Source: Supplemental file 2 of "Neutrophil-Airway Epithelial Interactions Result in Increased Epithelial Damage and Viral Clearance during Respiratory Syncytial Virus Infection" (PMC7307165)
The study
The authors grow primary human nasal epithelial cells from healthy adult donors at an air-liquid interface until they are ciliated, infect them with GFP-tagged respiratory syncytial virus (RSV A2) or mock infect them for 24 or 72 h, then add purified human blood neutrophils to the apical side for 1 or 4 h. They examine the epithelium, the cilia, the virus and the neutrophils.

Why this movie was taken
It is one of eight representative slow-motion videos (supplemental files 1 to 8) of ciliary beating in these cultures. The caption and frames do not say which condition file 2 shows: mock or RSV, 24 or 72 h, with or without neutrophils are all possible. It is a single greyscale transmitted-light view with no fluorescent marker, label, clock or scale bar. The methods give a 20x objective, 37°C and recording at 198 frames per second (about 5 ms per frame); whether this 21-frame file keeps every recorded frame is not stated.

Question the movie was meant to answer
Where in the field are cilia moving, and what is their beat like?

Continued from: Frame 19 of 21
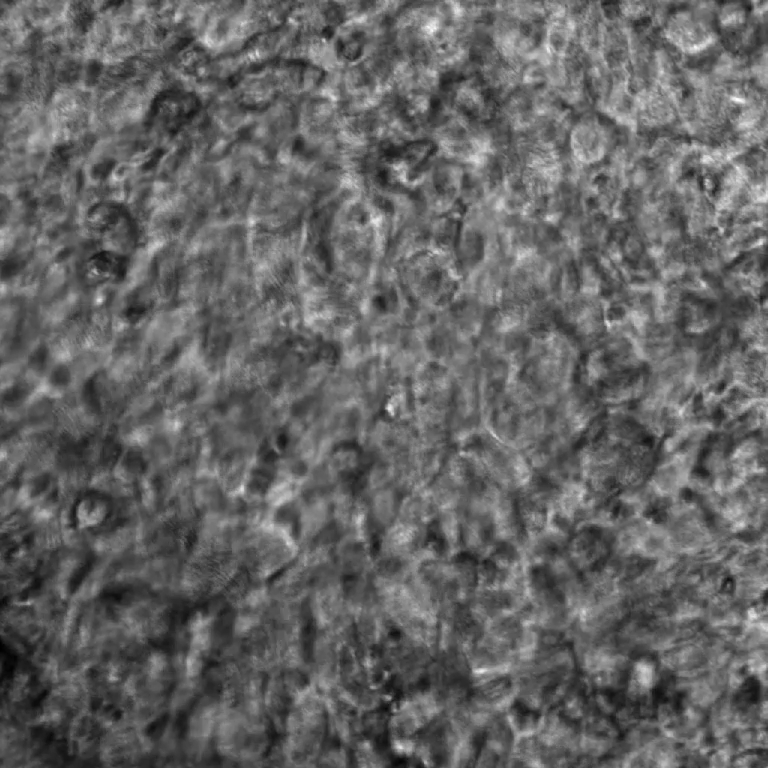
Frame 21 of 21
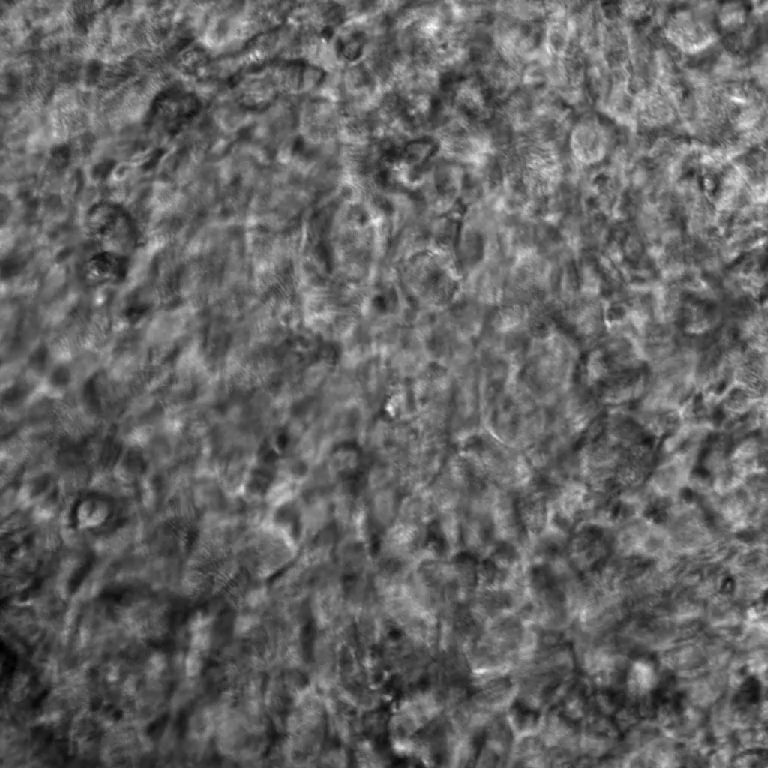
The ciliated cells are still beating out of step as the movie ends. Left of the large oval cell, the oblique cilia change little in the first step, then lose length and crispness in the second, while the nearly horizontal cilia below that cell become more distinct. Striping beside the dark angular body also shifts and stays clear. On the left, the faint striping above the isolated bright round body softens, which supports reading it as moving cilia. The upper paired body's rim and interior change again without displacement. The bright body near the lower edge bulges once more, five frames after the last time; it has also crept by roughly a sixth of its width since the start, so it is probably loosely held and pushed by cilia or mucus flow.

Taken together, many tufts repeat their pattern every three to five frames, most often four, so the movie probably holds about five beats. At 5 ms per frame that would be 50 Hz, whereas closely related nasal cultures beat at about 13 to 15 Hz [PMC7406857]. Each frame shown is therefore probably nearer 20 ms, and the movie about 0.4 s. Stroke direction and metachronal coordination remain unresolved, and quieter areas may lack cilia or have them out of focus. Since infected or neutrophil-exposed epithelium can also retain beating, this motion does not reveal the culture's condition.

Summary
Airway ciliated cells move mucus by beating motile cilia: dynein motors spend ATP to slide microtubule doublets, and the axoneme turns sliding into bending. In this living nasal epithelium, separate tufts kept moving throughout the 21 frames, and their motion was rhythmic. Across the moving patches, the pattern was most altered after two frames and came back after about four, with different patches recurring every three to five; quiet areas showed no such return. The oblique cilia left of the large oval cell faded at frames 3, 6 and 9 and returned each time, about every three frames. The horizontal cilia below that cell largely disappeared at frame 16 and were back at frame 17. Tufts beside the round cell, above the dark fold and beside the dark angular body changed at other moments. Frame-to-frame change was even, with no repeated frame or shared pause. If each recurrence is one beat, the movie holds about five beats. At 5 ms per frame that would be 50 Hz, implausible when human respiratory cilia were recorded at 3 to 18 Hz [PMC3607980], so frames were probably dropped: at about 13 to 15 Hz, as in closely related nasal cultures [PMC7406857], each step is roughly 17 to 20 ms and the movie 0.3 to 0.4 s. Cell borders and most rounded bodies stayed in place, so ciliary bending explains the flicker better than drift or refocusing. So short a movie could not reveal slow injury, shedding or neutrophil migration.

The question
The movie answers both parts, with limits. Cilia move in many tufts covering roughly half the field, though the exact share depends on focus and on how motion is defined. Active sites include left of and below the large oval cell (frames 3, 5, 16 and 17), beside the round cell further up (frames 7, 11 and 14), above the dark fold (frames 6, 10 and 13), beside the dark angular body (frames 9, 14 and 19) and, more faintly, on the left (frames 19 to 21). The beat is regular, at one cycle per three to five frames, and rates differ slightly between tufts, so they do not stay in step. Frequency in hertz cannot be read without the true frame interval, and with so few frames per cycle an alias of a faster beat cannot be strictly excluded. Amplitude, stroke direction and metachronal coordination remain unresolved. Five of the other supplemental files show a similar three-to-five-frame rhythm, so it does not identify this culture's condition. Apparently still areas cannot be called unciliated.

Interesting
1. Neighbouring ciliary groups around the oval cell differ in streak orientation, and tufts differ in rhythm, from about three to four frames per cycle. Poorly aligned beat axes and unequal rates could weaken directional mucus transport. Confidence is moderate for the unequal rates, low to moderate for misalignment, since streaks may be shafts at different phases or wavefronts. Longer recordings with every frame kept and tracked beads, then basal-foot orientation by electron microscopy, would test this.

2. Two rounded bodies respond to the beat in different ways. The upper paired body changes its rim and inner texture every four to five frames without moving, while the bright body near the lower edge bulges to one side at frames 1, 6, 11, 16 and 21 and creeps by roughly a sixth of its width. Cilia beside or beneath them probably cause both; either could be a bulging ciliated cell with its own cilia, and the creeping one a loosely attached cell or mucus. Confidence is moderate that cilia drive the rhythm, low on identity. Live focus stacks, then acetylated tubulin, epithelial and neutrophil markers in the same field, would decide.

3. Active tufts are separated by quieter areas. This could reflect mixed cell types, uneven surface height, or cilia that are lost or stalled. Confidence is moderate for the patchiness, low for its cause. Motion maps at several focal depths, matched to cilia and secretory-cell staining, would distinguish these.

